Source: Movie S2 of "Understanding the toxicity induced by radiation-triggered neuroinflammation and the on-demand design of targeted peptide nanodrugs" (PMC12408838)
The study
The authors study brain injury caused by radiotherapy, using zebrafish, mice and cultured cells, and test a drug-carrying nanoparticle against it. Part of the work looks at mitochondria and their DNA in BV2 cells, a mouse microglial line, after γ-irradiation.

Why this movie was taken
It belongs to the live-cell imaging of mitochondria and DNA. The supplement describes it as living BV2 cells after irradiation; no nanodrug is mentioned. Mitochondria are red (PK Mito Deep Red) and double-stranded DNA is green (SYBR Green, a dye not specific to mitochondrial DNA). Imaging was by structured illumination super-resolution microscopy with a 63x oil objective, the two colours excited one after the other. Single panel. The printed clock runs from 0.00 to 19.14 s over 30 frames, about 0.66 s apart. Scale bar 5 µm. The dose and the time since irradiation are not stated for this movie (the related figure uses 15 Gy), nor whether it is one plane or a projection. There is no unirradiated cell in this file for comparison.

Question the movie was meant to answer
In a living irradiated cell, what do the mitochondria look like, and where is the DNA signal relative to them over time?

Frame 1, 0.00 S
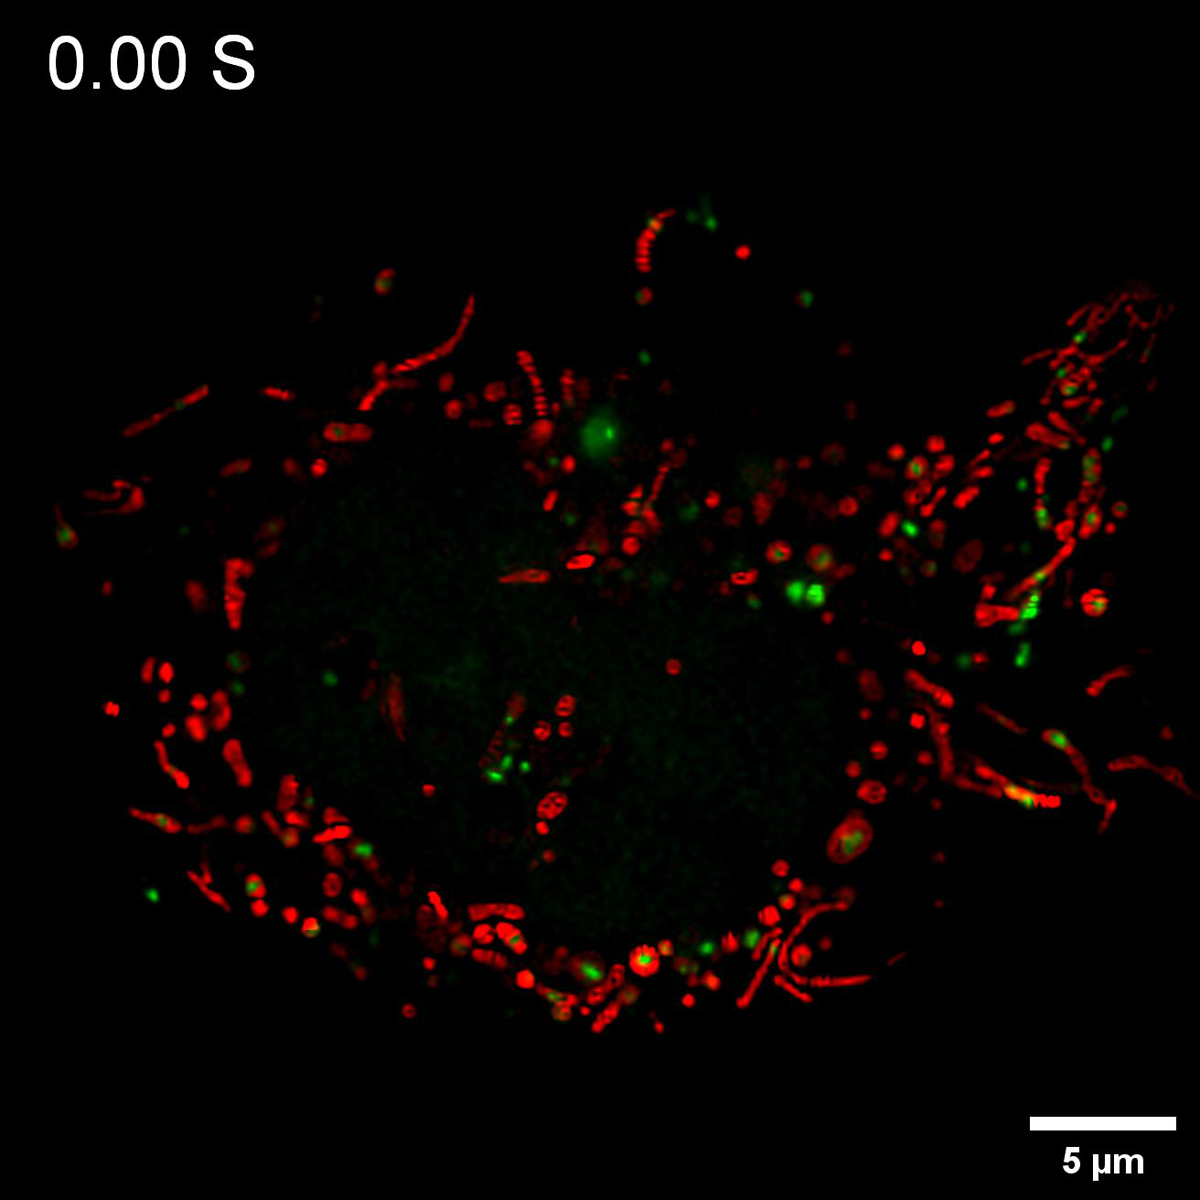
This is a BV2 microglial cell after γ-irradiation, with its mitochondria crowded around a large central area, probably the nucleus, that shows only a faint SYBR Green haze. Mitochondria normally form a changing network that fuses, divides and moves along microtubules. Their folded inner membrane, the cristae, carries the respiratory chain, and their DNA sits in the matrix as compact nucleoids. In other systems, damaged mitochondria can release this DNA into the cytosol, where sensors such as cGAS–STING trigger inflammation. The movie asks whether DNA stays inside the organelles over about 19 s.

The population is already mixed. Many mitochondria around the nucleus are short rods or spheres, while longer tubules persist toward the cell edge and in the extension. PK Mito Deep Red shows cross-bands in several, which may be cristae or striping from the reconstruction. One swollen mitochondrion beside the nucleus, about 2 µm long, encloses DNA within a rim of membrane, and other round ones hold central nucleoids. Fragmentation and swelling fit radiation stress, but without an unirradiated cell the cause is unproven.

About half of the bright DNA spots lie mostly on mitochondria, while nearly four in ten have almost no mitochondrial signal on them, including a pair at the nuclear border. Each spot of the pair is roughly 0.6 µm across, far wider than a single nucleoid of about 0.1 µm (PMC6143240). They could be released or clustered DNA, DNA in depolarised or out-of-focus mitochondria, or lysosomes.

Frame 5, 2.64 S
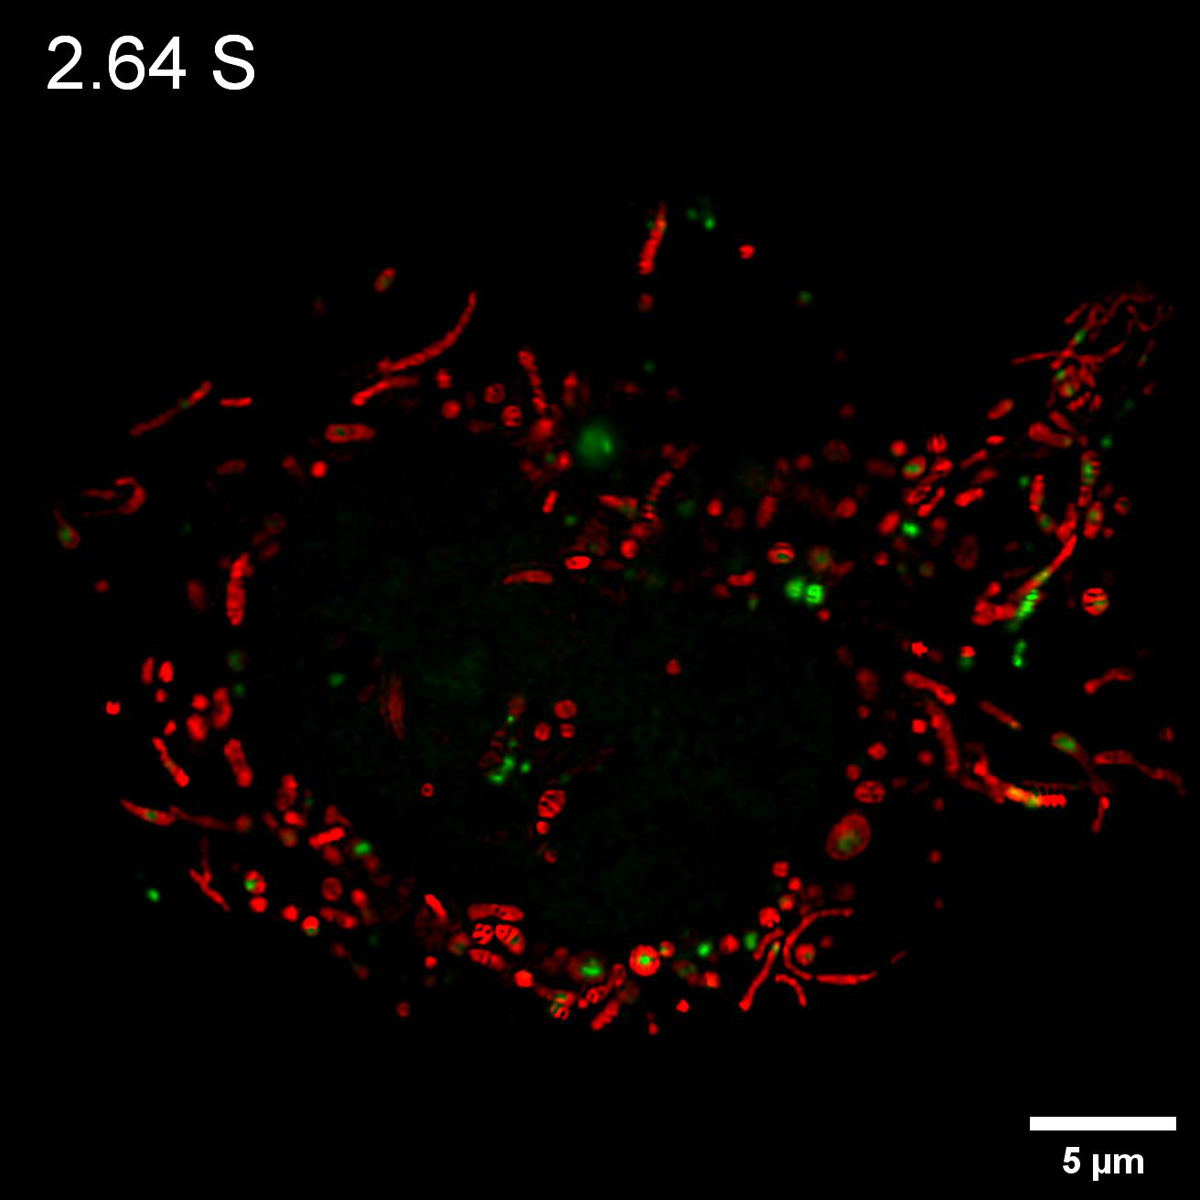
The cell is still moving its mitochondria, so at least part of its transport machinery works. In the cytoplasm near the upper cell edge, one short rod slides about 1.9 µm outward in the first 2 s, close to 1 µm/s, then turns and comes back about 0.5 µm in the last 0.66 s. A fast run followed by an abrupt reversal fits opposing motors (probably kinesin and dynein) on a microtubule better than drift. A mitochondrion at the upper periphery changes from curved to nearly straight, so its membrane is flexible or being tugged. Most of the spheres around the nucleus barely shift; they may be tethered or crowded.

DNA largely keeps its place. The swollen mitochondrion still encloses its DNA within an unbroken-looking rim, and the bright pair at the nuclear border stays put, with no organelle seen expelling it. The large hazy DNA body above the nucleus drifts about 0.4 µm as a unit, more like a contained compartment, perhaps a lysosome, than freely diffusing DNA. I see no clear DNA release, fusion or division yet.

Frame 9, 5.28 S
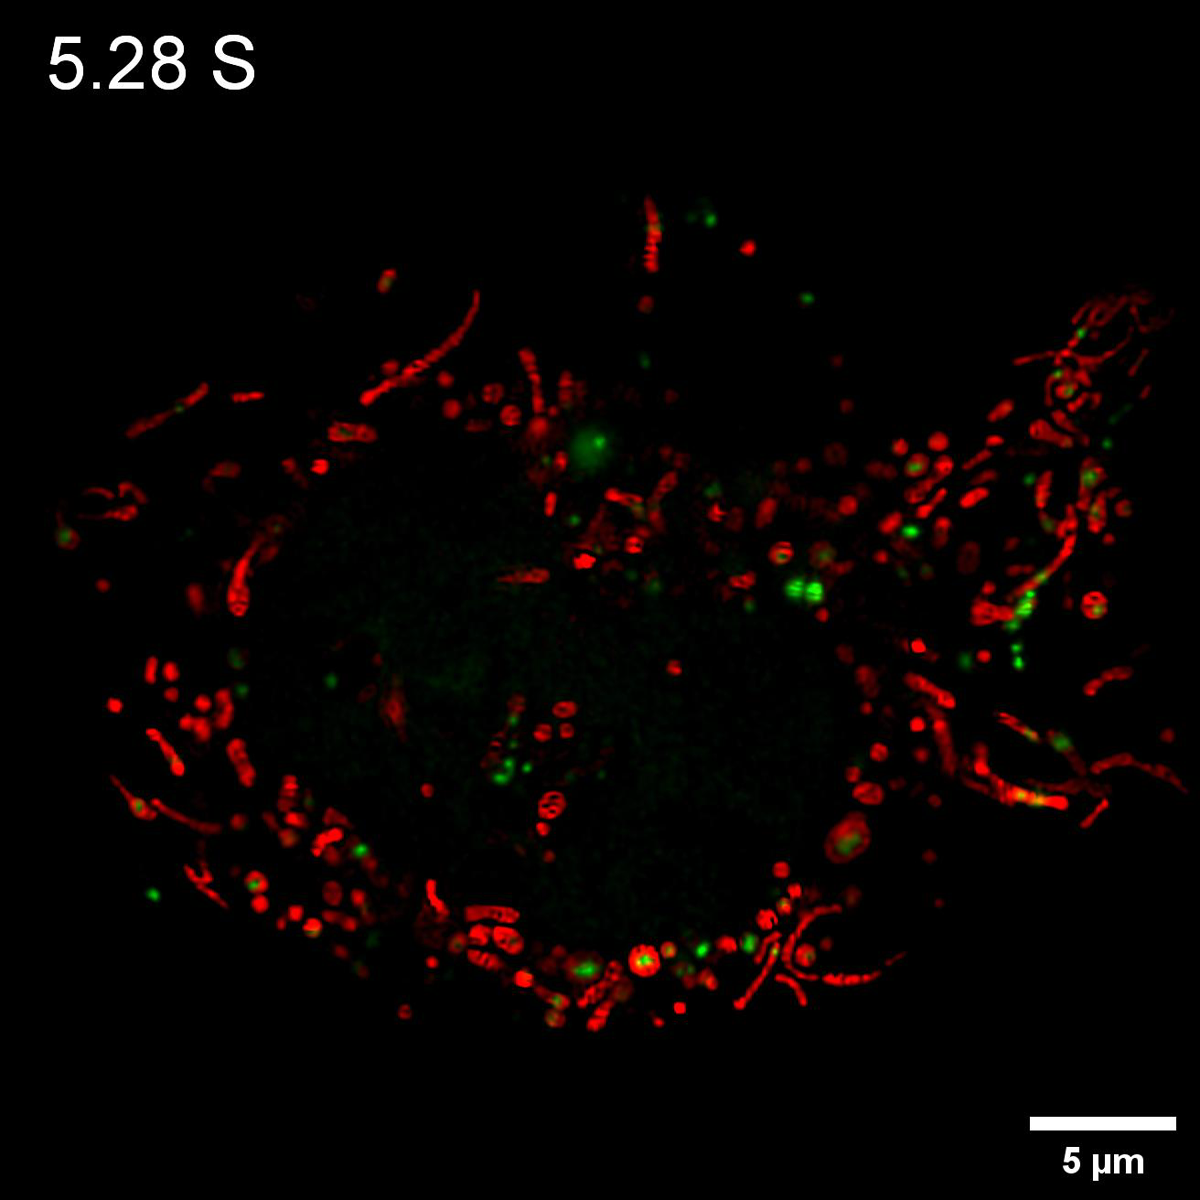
The cell is reshaping its mitochondria within seconds. Beside the nucleus, a stout mitochondrion becomes a bulb with a thin tail reaching about 1 µm toward a faint neighbour. The tail appears progressively, which suggests a motor drawing out the membrane, as kinesin-1 does when it pulls thin tubules from mitochondria in other cells (PMC7478960), although a part tilting into focus could look the same. No fusion is proven.

Low on the same flank, a mitochondrion with DNA in its swollen part loosens its contact with the thin tubule beside it, and the DNA stays in the swollen part. The signal between them dips without being lost, and they looked just as loosely connected at 0.00 s, so two touching organelles sliding apart is likelier than fission.

In the extension, a DNA-bearing mitochondrion loses almost half of its PK Mito signal while its DNA stays nearly as bright. Lost membrane potential would do this, but so could a shift in focus. The swollen DNA-filled mitochondrion and the bright pair hold their places, so I still see no DNA release. Cross-bands in some thin rods come and go, so those may partly be reconstruction artefacts.

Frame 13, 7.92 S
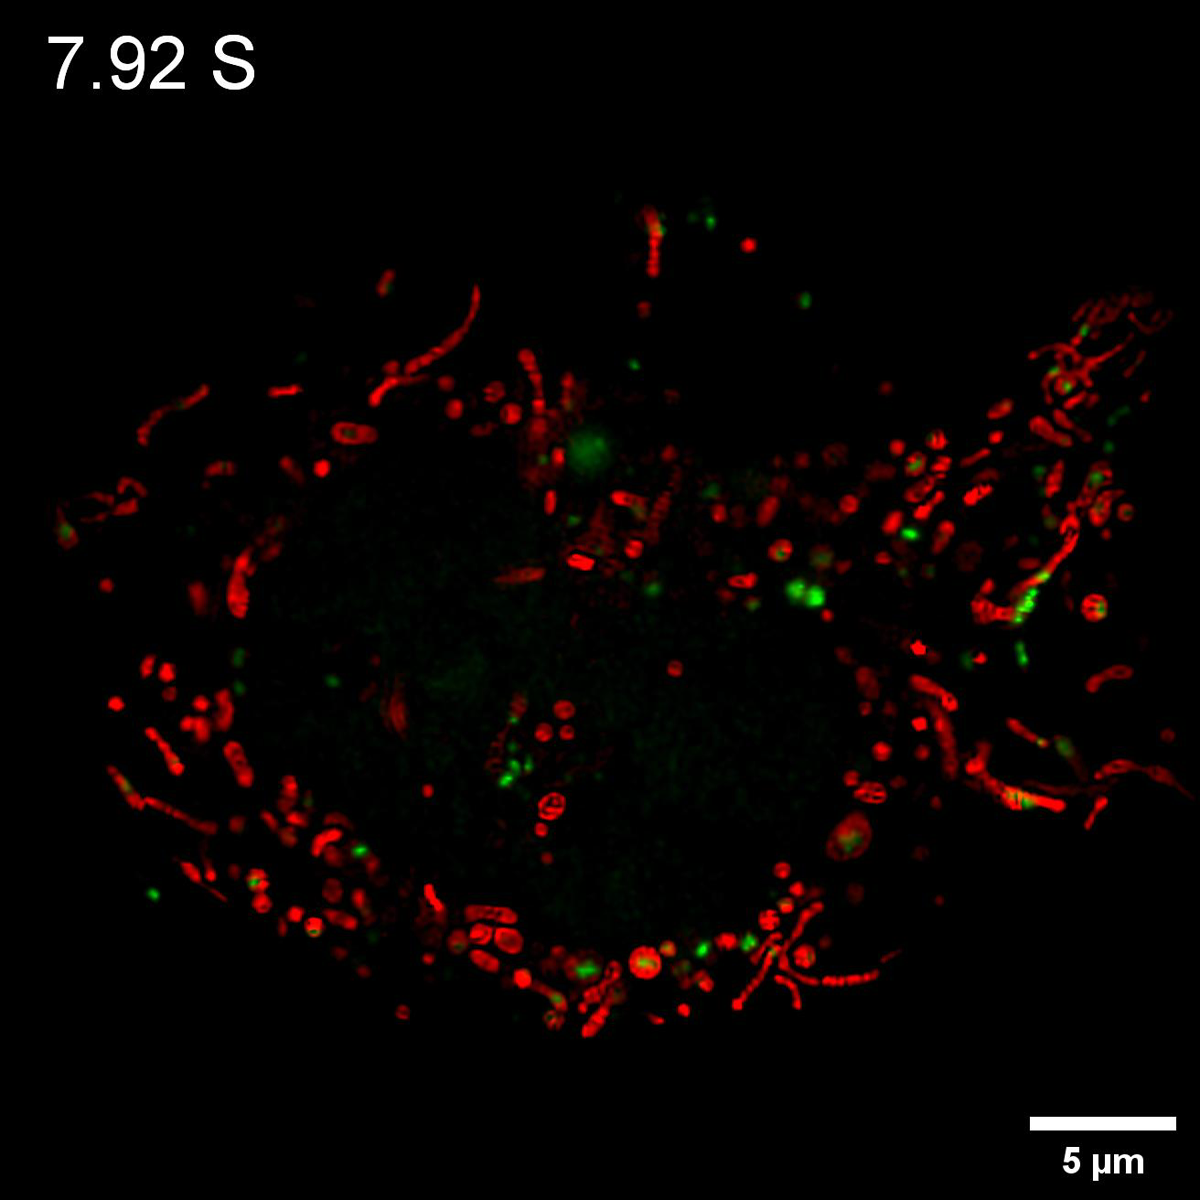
The cell is making and loosening mitochondrial contacts within seconds. On the lower flank, the DNA-containing mitochondrion and the thin tubule beside it stay in contact while both change angle, so the earlier loosening was not a completed division. The stout mitochondrion beside the nucleus draws its thin tail back in by 7.92 s, so that extension was reversible.

Transport continues: near the upper edge, the short rod that first ran outward now travels about 1.3 µm back, mostly parallel to the cell border and slightly nucleus-ward, probably on a microtubule motor pulling the other way. A long tubule nearby again shows as two overlapping pieces. They were already two at the start and only looked continuous at 5.28 s, so this is a contact between neighbours and no sign of a split.

DNA still holds its place. The swollen mitochondrion keeps its DNA enclosed, and the bright pair stays at the nuclear border. In the extension, two neighbouring DNA spots with little mitochondrial signal come to look like one short rod. They may have drawn together or turned within one compartment, but nothing shows them leaving a mitochondrion.

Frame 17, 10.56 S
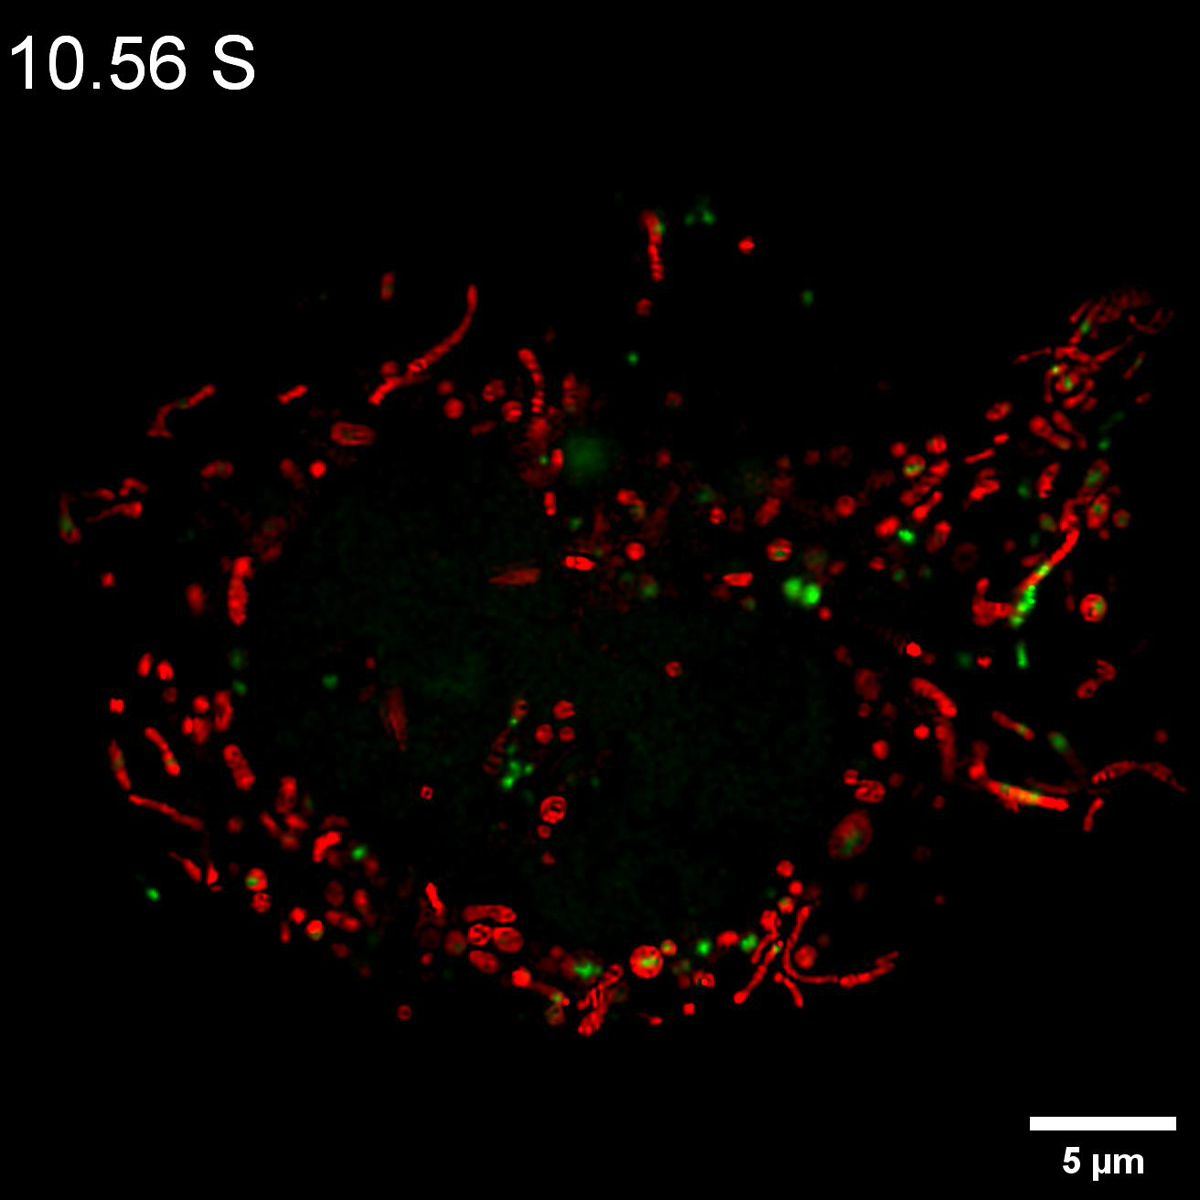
The cell keeps remodelling its mitochondria while their DNA stays local. At the lower nuclear border, a long curved tubule slides around its own bend. The arm beside the nucleus draws back while the outer arm advances about 0.5 µm and overlaps a small rod that had lain just beyond its tip. A motor pulling one end along a microtubule could do this, and the contact could precede fusion.

In the extension, a curved mitochondrion shortens and narrows in the middle over about 2 s, becoming two rounded lobes. This could be early fission, for which Drp1 would be the usual constricting protein, but folding or tilting fits too, and the lobes have not clearly moved apart. Nearby, a rod slides about 0.5 µm away from a DNA-bearing body, and the small DNA spot near its end appears to travel with it, as expected for a nucleoid held inside.

On the lower left flank, the DNA-bearing mitochondrion and its thin neighbour show a gap of about 0.2 µm at 10.56 s; earlier loosening did not last, so I do not call this fission. The short rod near the upper edge mostly turns, consistent with stop-and-go transport. The swollen mitochondrion and bright DNA pair hold, while the hazy DNA body above the nucleus dims and loses its bright speck, as if leaving focus.

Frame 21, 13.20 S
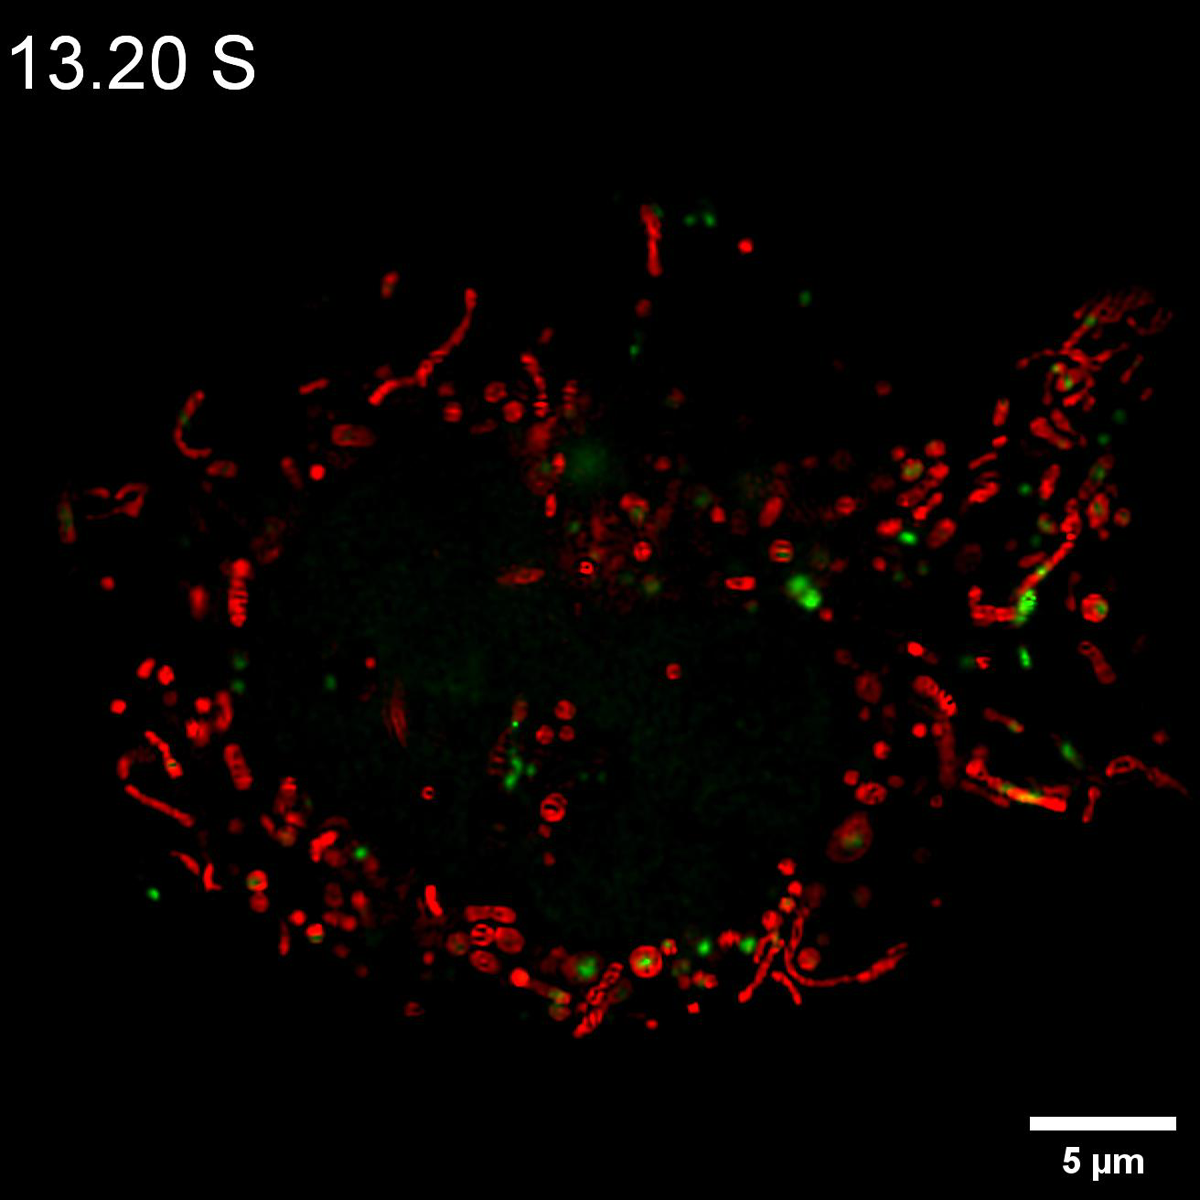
The cell keeps bending and turning its mitochondria. Near the upper left edge, an angled tubule curls into a hook within about 2 s, carrying a faint DNA signal. Opposing motors, or a pull on one end with the other anchored, could do this. The neighbouring short rod resumes travel, covering about 0.7 µm.

On the lower left flank, the DNA-bearing mitochondrion and its thin neighbour touch again, then show a complete gap at 13.20 s as the first piece curls away and fades. In the extension, the two rounded lobes look like one elongated body again, which has turned steeply; this weakens my early-fission reading and favours folding or tilting. Above the nucleus, a short rod contracts to a small ring over the last second or so. It may be rounding up or turning end-on, so some "spheres" may be rods seen along their axis.

The bright DNA pair turns by about 30° but stays together, as expected if it is attached or shares a compartment. Another DNA body in the extension shifts about 0.4 µm along a mitochondrial outline that has faded to about a quarter of its starting signal, while the DNA keeps about two thirds. Weak mitochondrial staining therefore need not mean released DNA. The swollen mitochondrion still encloses its DNA.

